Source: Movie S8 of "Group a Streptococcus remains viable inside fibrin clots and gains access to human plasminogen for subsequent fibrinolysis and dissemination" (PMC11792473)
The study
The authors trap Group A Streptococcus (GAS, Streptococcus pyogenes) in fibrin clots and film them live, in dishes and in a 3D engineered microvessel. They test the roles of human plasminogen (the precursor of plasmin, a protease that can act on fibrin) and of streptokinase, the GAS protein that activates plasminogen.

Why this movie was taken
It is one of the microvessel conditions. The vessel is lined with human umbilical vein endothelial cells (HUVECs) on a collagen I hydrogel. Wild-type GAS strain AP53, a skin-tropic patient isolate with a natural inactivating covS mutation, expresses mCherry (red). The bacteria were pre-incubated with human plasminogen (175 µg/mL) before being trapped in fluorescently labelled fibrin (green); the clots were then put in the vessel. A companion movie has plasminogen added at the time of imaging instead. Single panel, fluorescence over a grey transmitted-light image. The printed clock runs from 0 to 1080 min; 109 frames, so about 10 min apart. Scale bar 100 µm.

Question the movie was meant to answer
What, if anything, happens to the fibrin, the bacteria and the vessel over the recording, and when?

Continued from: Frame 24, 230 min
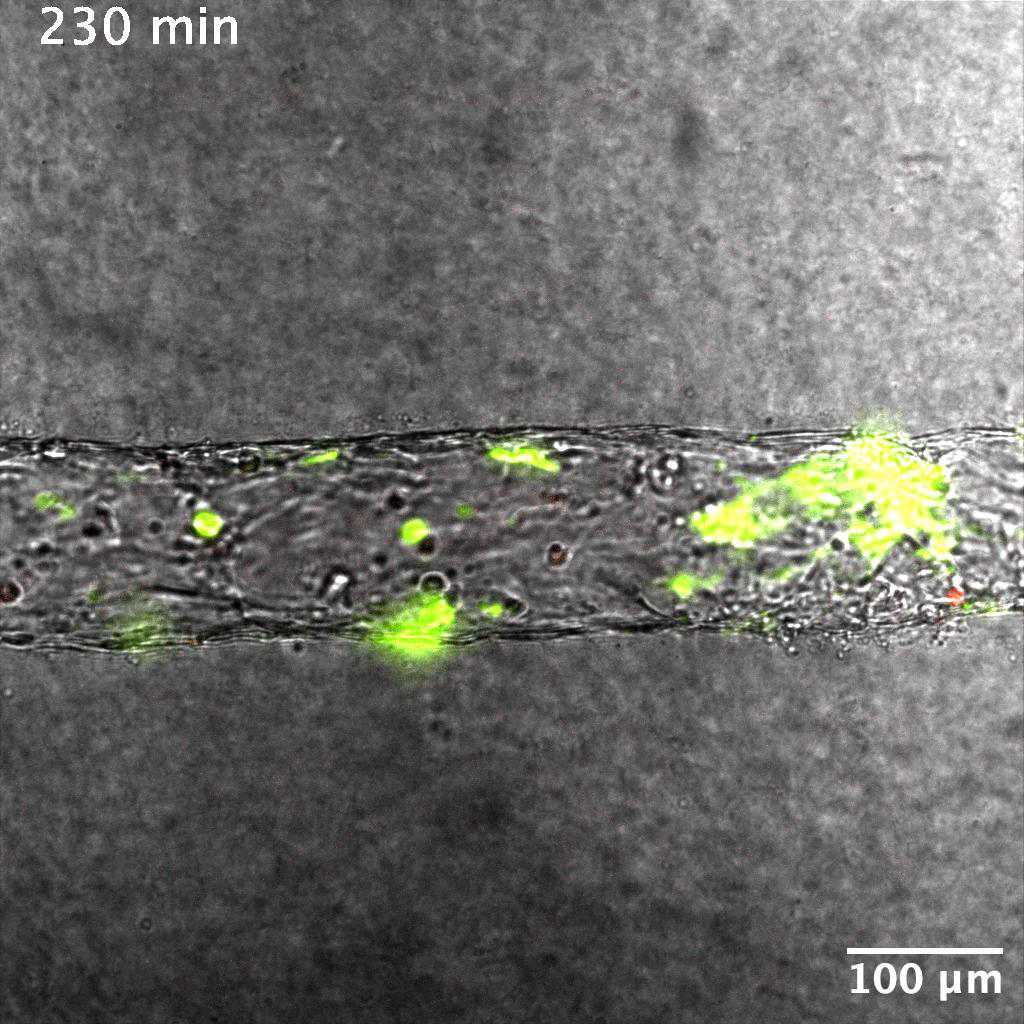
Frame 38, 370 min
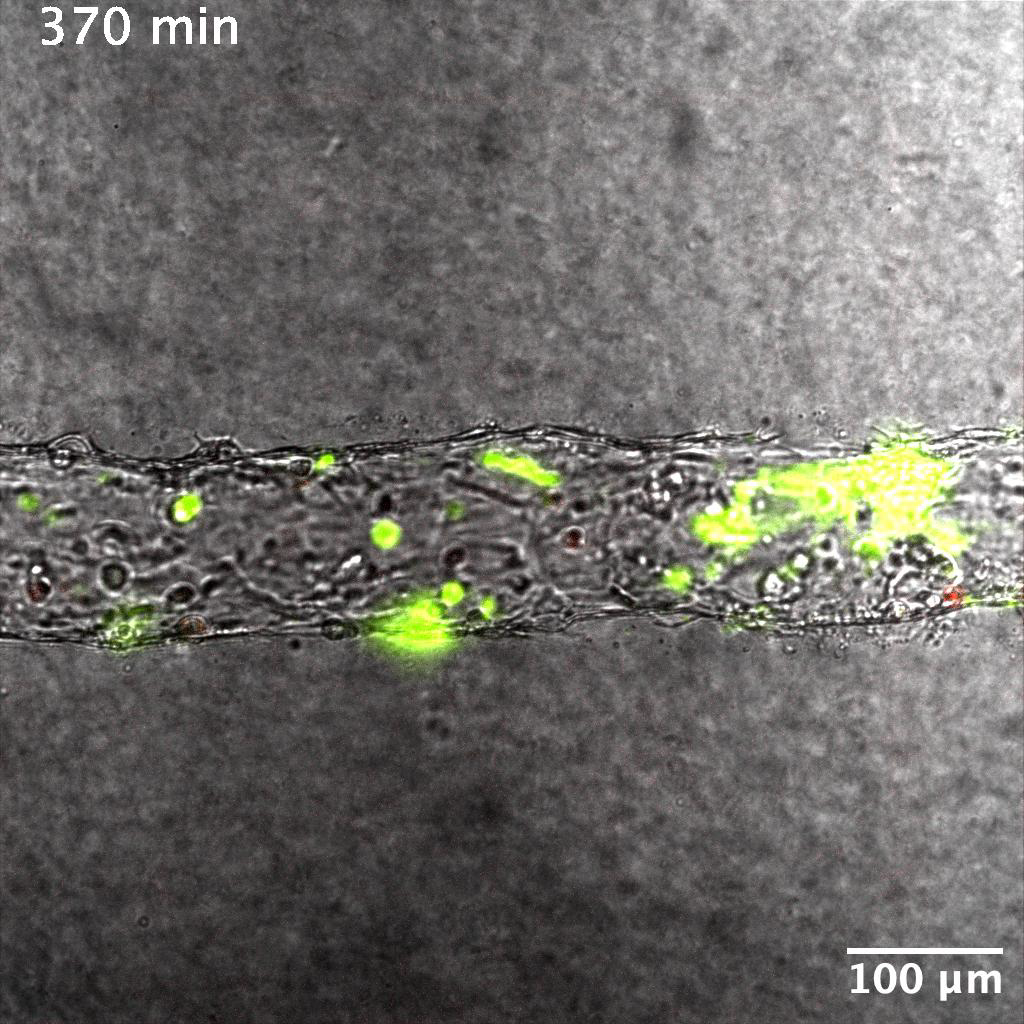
The endothelium is now remodelling along with the fibrin, and still without bulk lysis. From about 300 min, cells on the wall opposite the wall clot push short, spiky arches into the collagen, and both walls become more scalloped while staying continuous. This is probably cells protruding or pulling on the gel, as in early sprouting, although stress-related blebbing or local detachment could look similar.

A rounded bead separates progressively from the wall clot after 300 min, whose main body stays bright. Under the largest clot, the thin fringe has mostly gone, and large rounded, vesicle-like bodies sit there among small fibrin beads. Plasmin cutting could release such pieces, but cells could also tear or engulf them. The mid-lumen bead drifts nearly 20 µm, and another moves beside a refractile body, which supports cell-borne transport.

The separate mCherry focus has not expanded. Several rounded bodies carry faint mCherry-channel signal, including one on the wall that rounded up from a flat streak. This could be cell-associated bacteria or autofluorescence from dying cells, so it does not establish bacterial spread.

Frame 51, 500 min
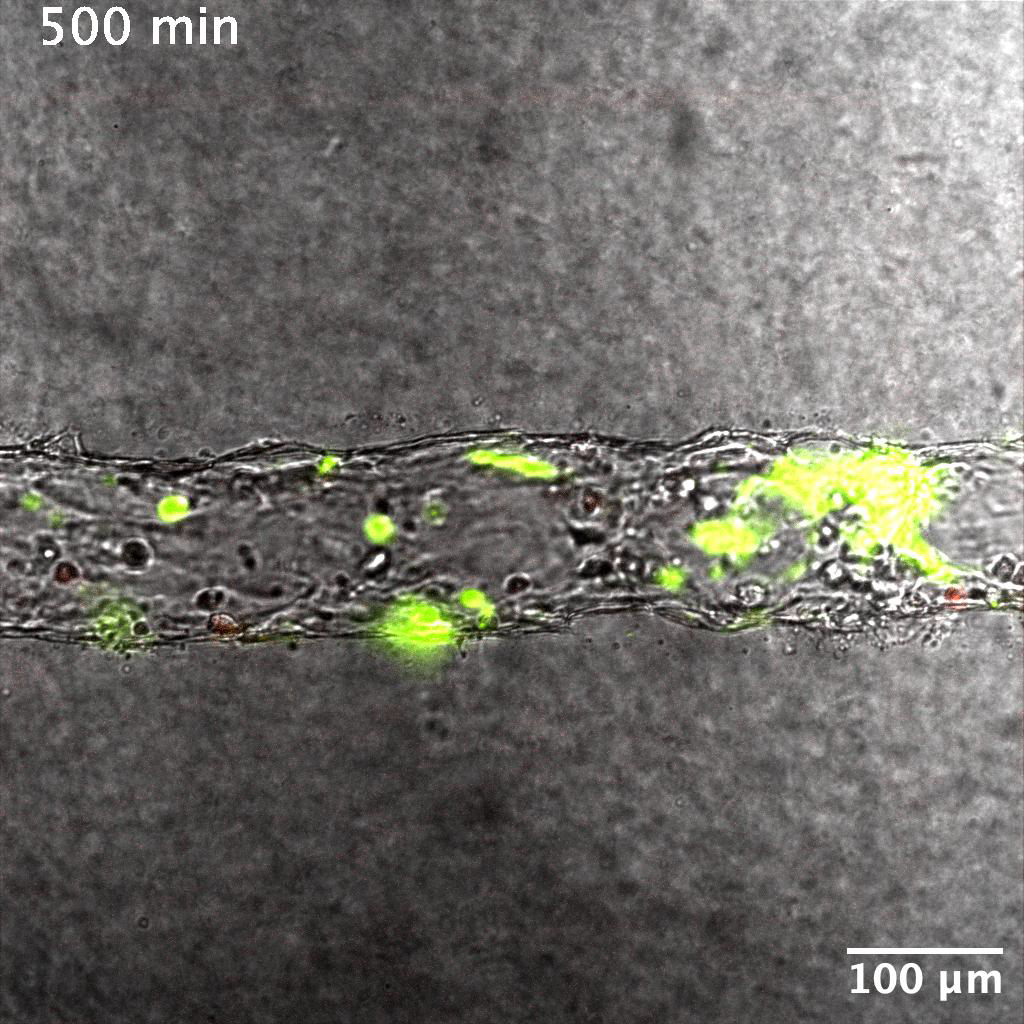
The largest clot is being pulled apart in one place and drawn together in another, which fits tension on the mesh better than uniform lysis; its total signal has not fallen. The lobe on its inner side has rounded up and lost its bright bridge to the core, apparently from about 460 min. At the other end a corner has been drawn into a tapered tail toward the bacterial focus. Plasmin may have weakened the bridge, but refractile cells filling the gap could have torn it.

The wall clot shows fragments moving the other way: its two beads come together by 440-460 min and stay joined as the main body rounds up. Lysis would not reunite pieces, so endothelial cells are probably gathering the fibrin.

Of the two arches on the opposite wall, one has flattened into a low, broad bulge. The other rose into a sharp point by 430 min and is still pointed, though lower. At least one is therefore a transient protrusion; early sprouting remains possible for the other. Rounded, granular bodies still crowd beneath the largest clot, but both walls remain continuous. The separate mCherry focus has not clearly expanded after more than eight hours, so bacterial escape is still not evident.

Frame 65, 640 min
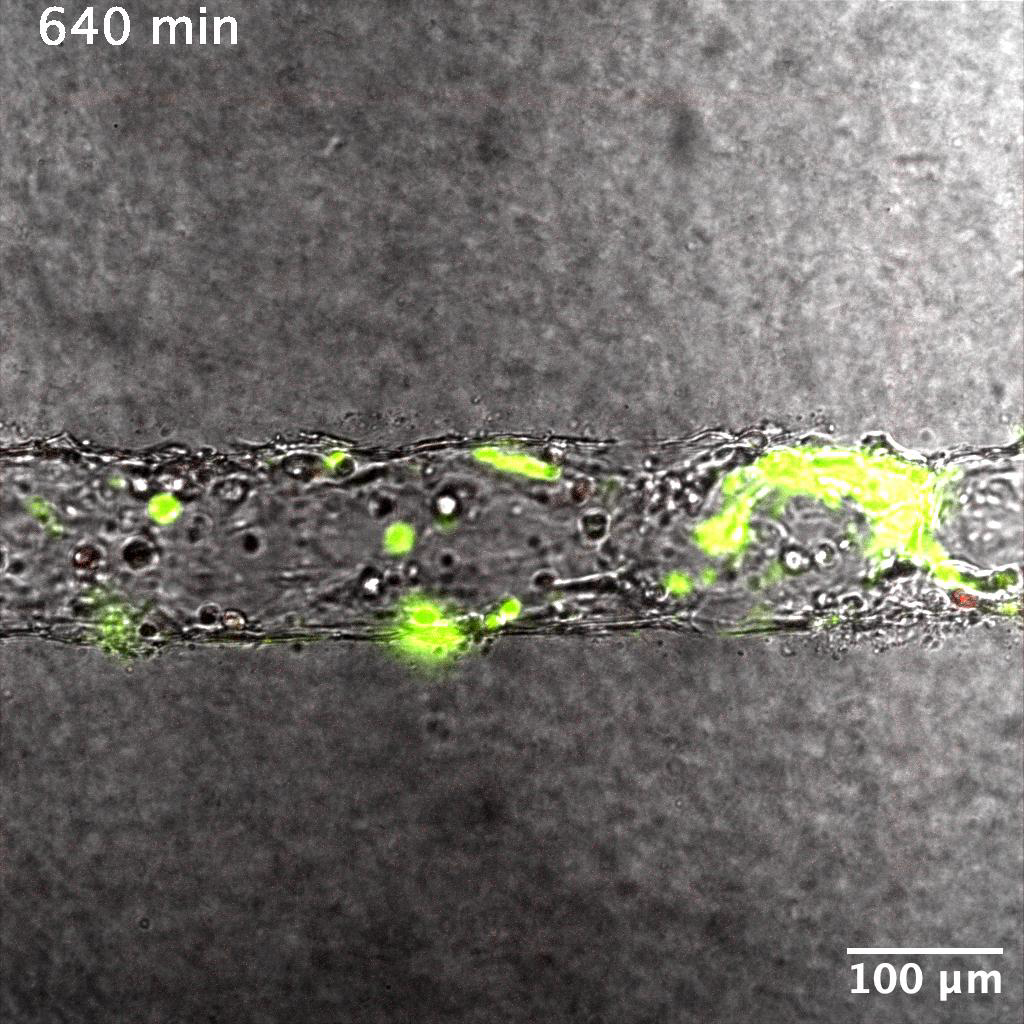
The large clot is being rejoined and drawn into an arch, which points more to cells pulling and compacting fibrin than to plasmin clearing it. Its inner lobe reconnects to the core by about 550 min, and the link then tightens into a dense, curved arm around rounded cells. This weakens my 500 min suggestion that plasmin had cut that bridge; the mesh was probably stretched thin, hidden by cells or out of focus. The tail has lengthened over a raised endothelial ridge, as if under tension. Local digestion could still help open the centre of the arch, but the arms remain bright.

Beside the wall clot, the beads string out and separate again while the main body persists, so fragments are still being pulled around. More rounded, refractile bodies now occupy the lumen, probably detached or stressed endothelial cells. One wall stretch near the large clot has become indistinct, through thinning or defocus; nothing has visibly crossed it. The separate mCherry focus shows no clear outgrowth.

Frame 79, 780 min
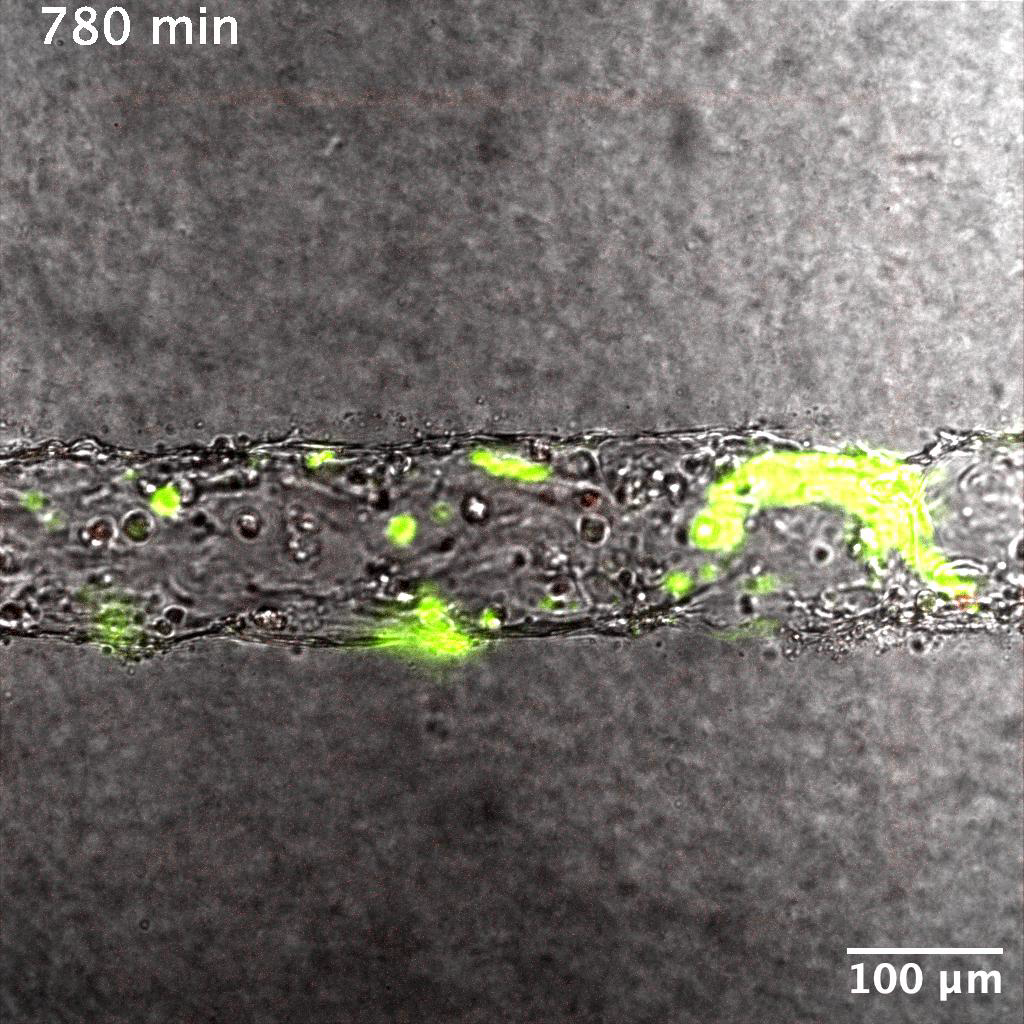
The large clot is still being compacted, and its persistence into a thirteenth hour, with no fall in total fibrin signal, argues against effective plasmin clearance so far. Its arch becomes smoother and more uniformly bright, the inner lobe rounds into a dense knob, and the tail's far end no longer extends past the bacterial focus. Cell traction probably drives this, though fibrin recoil would also fit. The wall clot instead draws out into streaks along the endothelium, as expected if attached cells are pulling its fibres. Its nearby beads move apart and dim, so local digestion, engulfment or loss of focus remains possible.

The endothelium is increasingly disordered: granular bodies spread beneath the large clot, and a mid-lumen cell looks blebbed, suggesting stress or death. The wall stretch that was indistinct at 640 min opens into an apparent gap, then regains a continuous outline by 780 min, while the border over the clot becomes unclear. Neither establishes a breach.

The separate mCherry focus beside the tail is dimmer at its centre but covers about the same area as at 640 min. The tail's fibrin probably overlies part of it, or it has left focus; neither bacterial loss nor outgrowth is visible.

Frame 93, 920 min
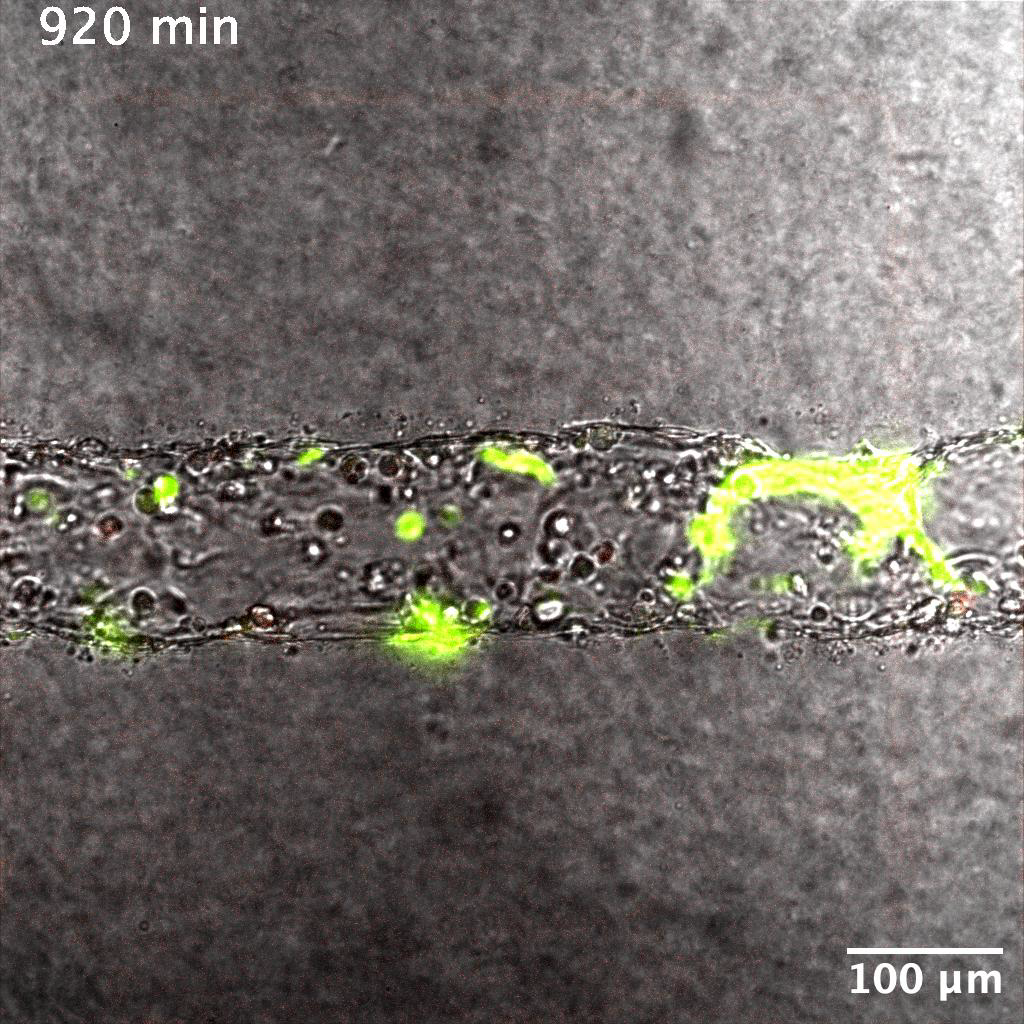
The fibrin is still being pulled into new shapes, and the large clot is now strung under tension. Its rounded inner knob lengthens from about 850 min into a tapering leg that nearly reaches the small bead near the opposite wall, while the arch and tail become slimmer and more angular. Attached cells are probably stretching it between anchor points. Plasmin may also be thinning it, since the projected fibrin area appears somewhat smaller, but the remaining mesh is bright and connected. The wall clot gathers its streaks back into a compact, frayed mass by about 850 min, so the drawn-out shape I noted at 780 min was reversible.

The endothelial ridge beneath the inner leg flattens by about 850 min, perhaps through released tension or detachment. More rounded, dark or refractile bodies occupy the lumen, consistent with continuing endothelial stress or shedding, yet both walls remain traceable. Small mCherry signal beside the tail persists, making complete loss there unlikely; it shows no outgrowth.

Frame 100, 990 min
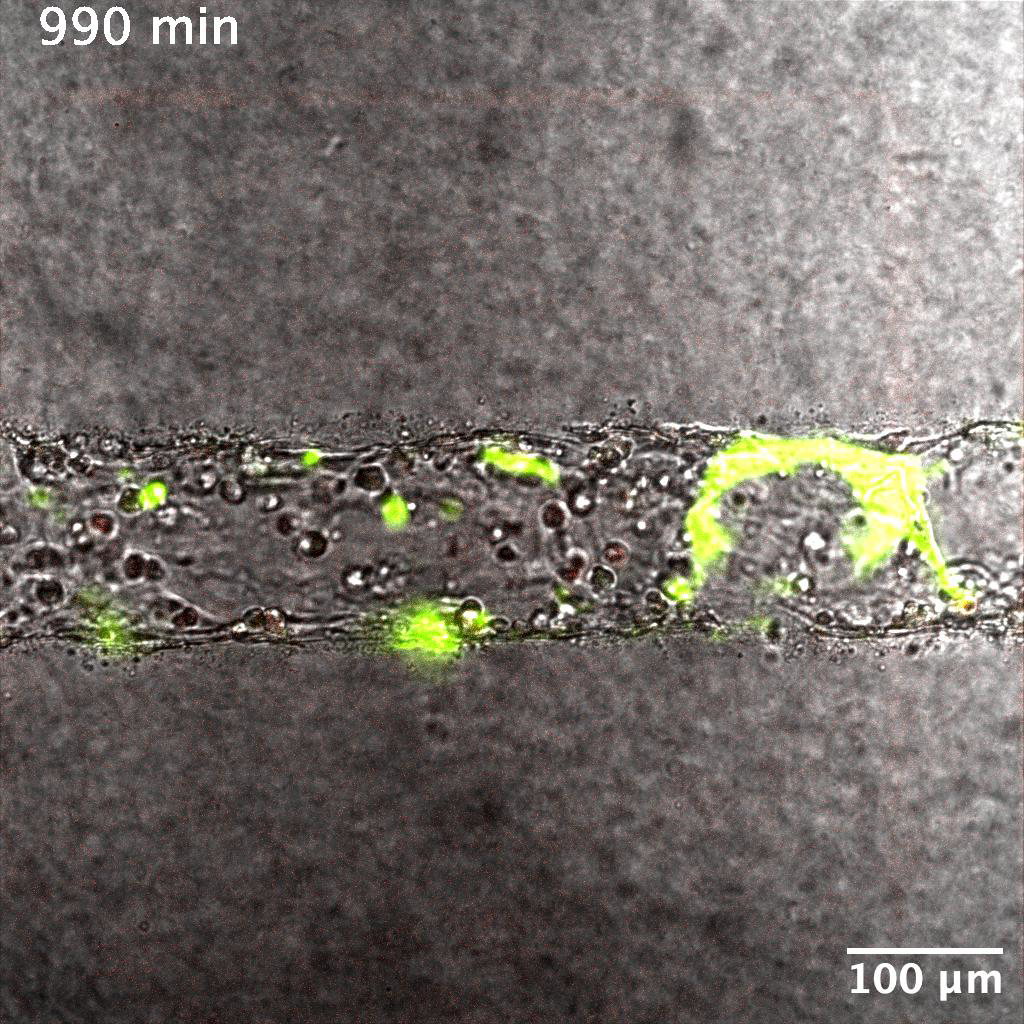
The large clot is still being stretched and consolidated, and after more than sixteen hours total fibrin signal shows no bulk lysis. Its inner leg now meets the small bead near the opposite wall, the arch is smoother and more curved, and the tail has thinned into a taut cord ending at the mCherry focus. Endothelial cells anchored at both ends are probably pulling on it; plasmin may be thinning the cord but has not cut it. The wall clot becomes more compact, with a rounded cell overlapping its edge, and its signal has dropped by about an eighth since 960 min, so some loss there is possible alongside cell-driven gathering.

A new layer of fine grains, each roughly 1-2 µm, has begun to appear just outside the endothelial line above the large clot's outer corner from about 970-980 min. Grains of that size could be bacteria multiplying between the endothelium and the collagen, or fine cell debris; they carry no clear mCherry.

The endothelium looks more stressed. A bright, refractile cell on the wall shrinks and breaks up by about 970 min, possibly dying or leaving focus, and more rounded cells carry faint mCherry-channel signal. Autofluorescence, associated bacteria or the slowly rising background in that channel could explain it. The focus at the tail tip is not larger, so outgrowth from it remains unproven. Both walls are still traceable.

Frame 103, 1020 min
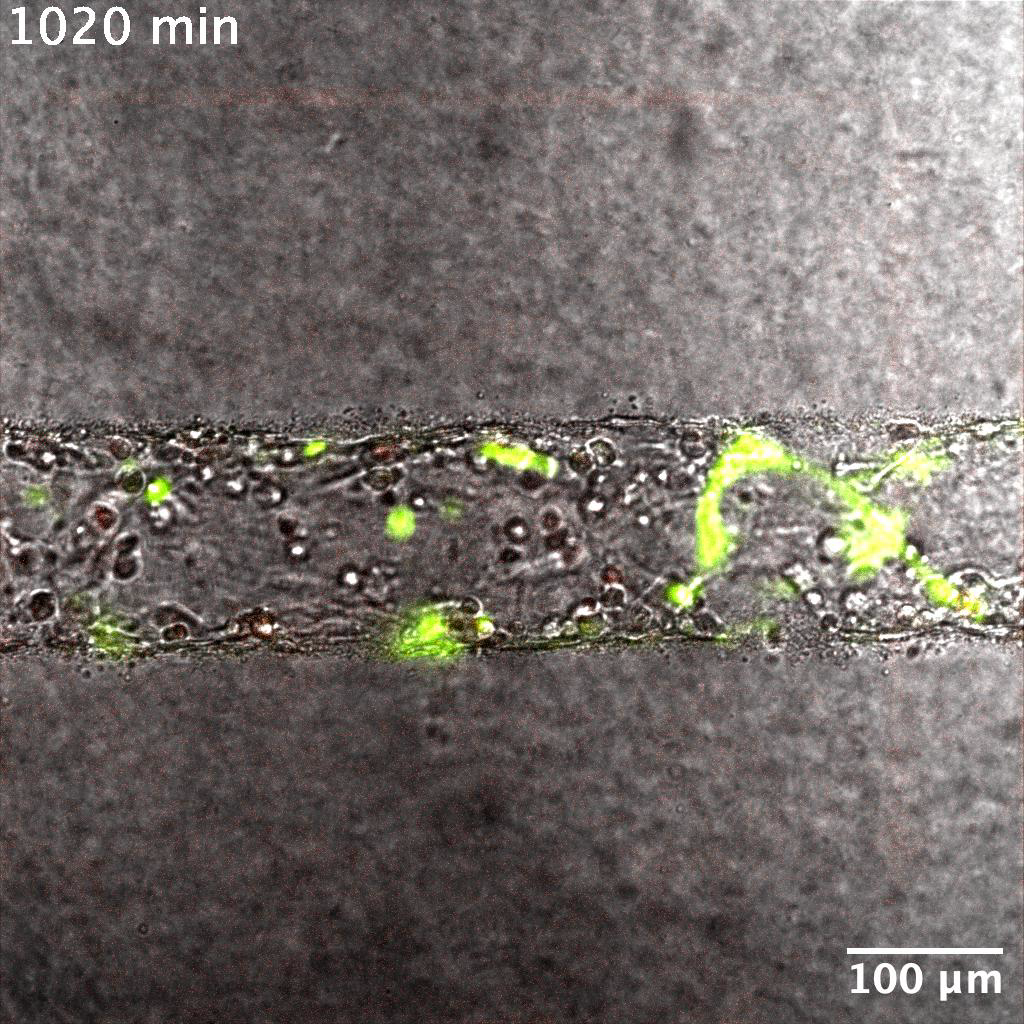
The fibrin has begun to be lost, starting at the large clot's strained outer corner, the fastest change for hours. The taut cord from that corner fades and thins by 1000 min and is gone as a continuous strand by 1010 min, while fibrin beads now link the inner lobe to the bacterial focus. The corner then frays, and by 1020 min that side of the arch narrows to a slanting strand, leaving a dim, torn-looking patch of fibrin near elongated cells. Tearing alone would gather the mesh elsewhere, but the area of bright fibrin has fallen by about a fifth since 980 min and the wall clot has lost over a third of its signal since 960 min. Plasmin cutting fibres already strained by cells fits better, though focus may contribute.

The fine grains outside the wall are spreading in the same place. By 1010 min they form a dense band over the failing corner, and by 1020 min they fill the space the arch has vacated, while the endothelial line there becomes discontinuous. Bacteria multiplying beside the clot would explain both the grains and the local loss, and streptokinase would then be concentrated there. The grains lack clear mCherry, so this is an inference and debris is possible.

The other arm persists, and rounded cells crowd around the tail. mCherry there remains small and speckled, without visible outgrowth.

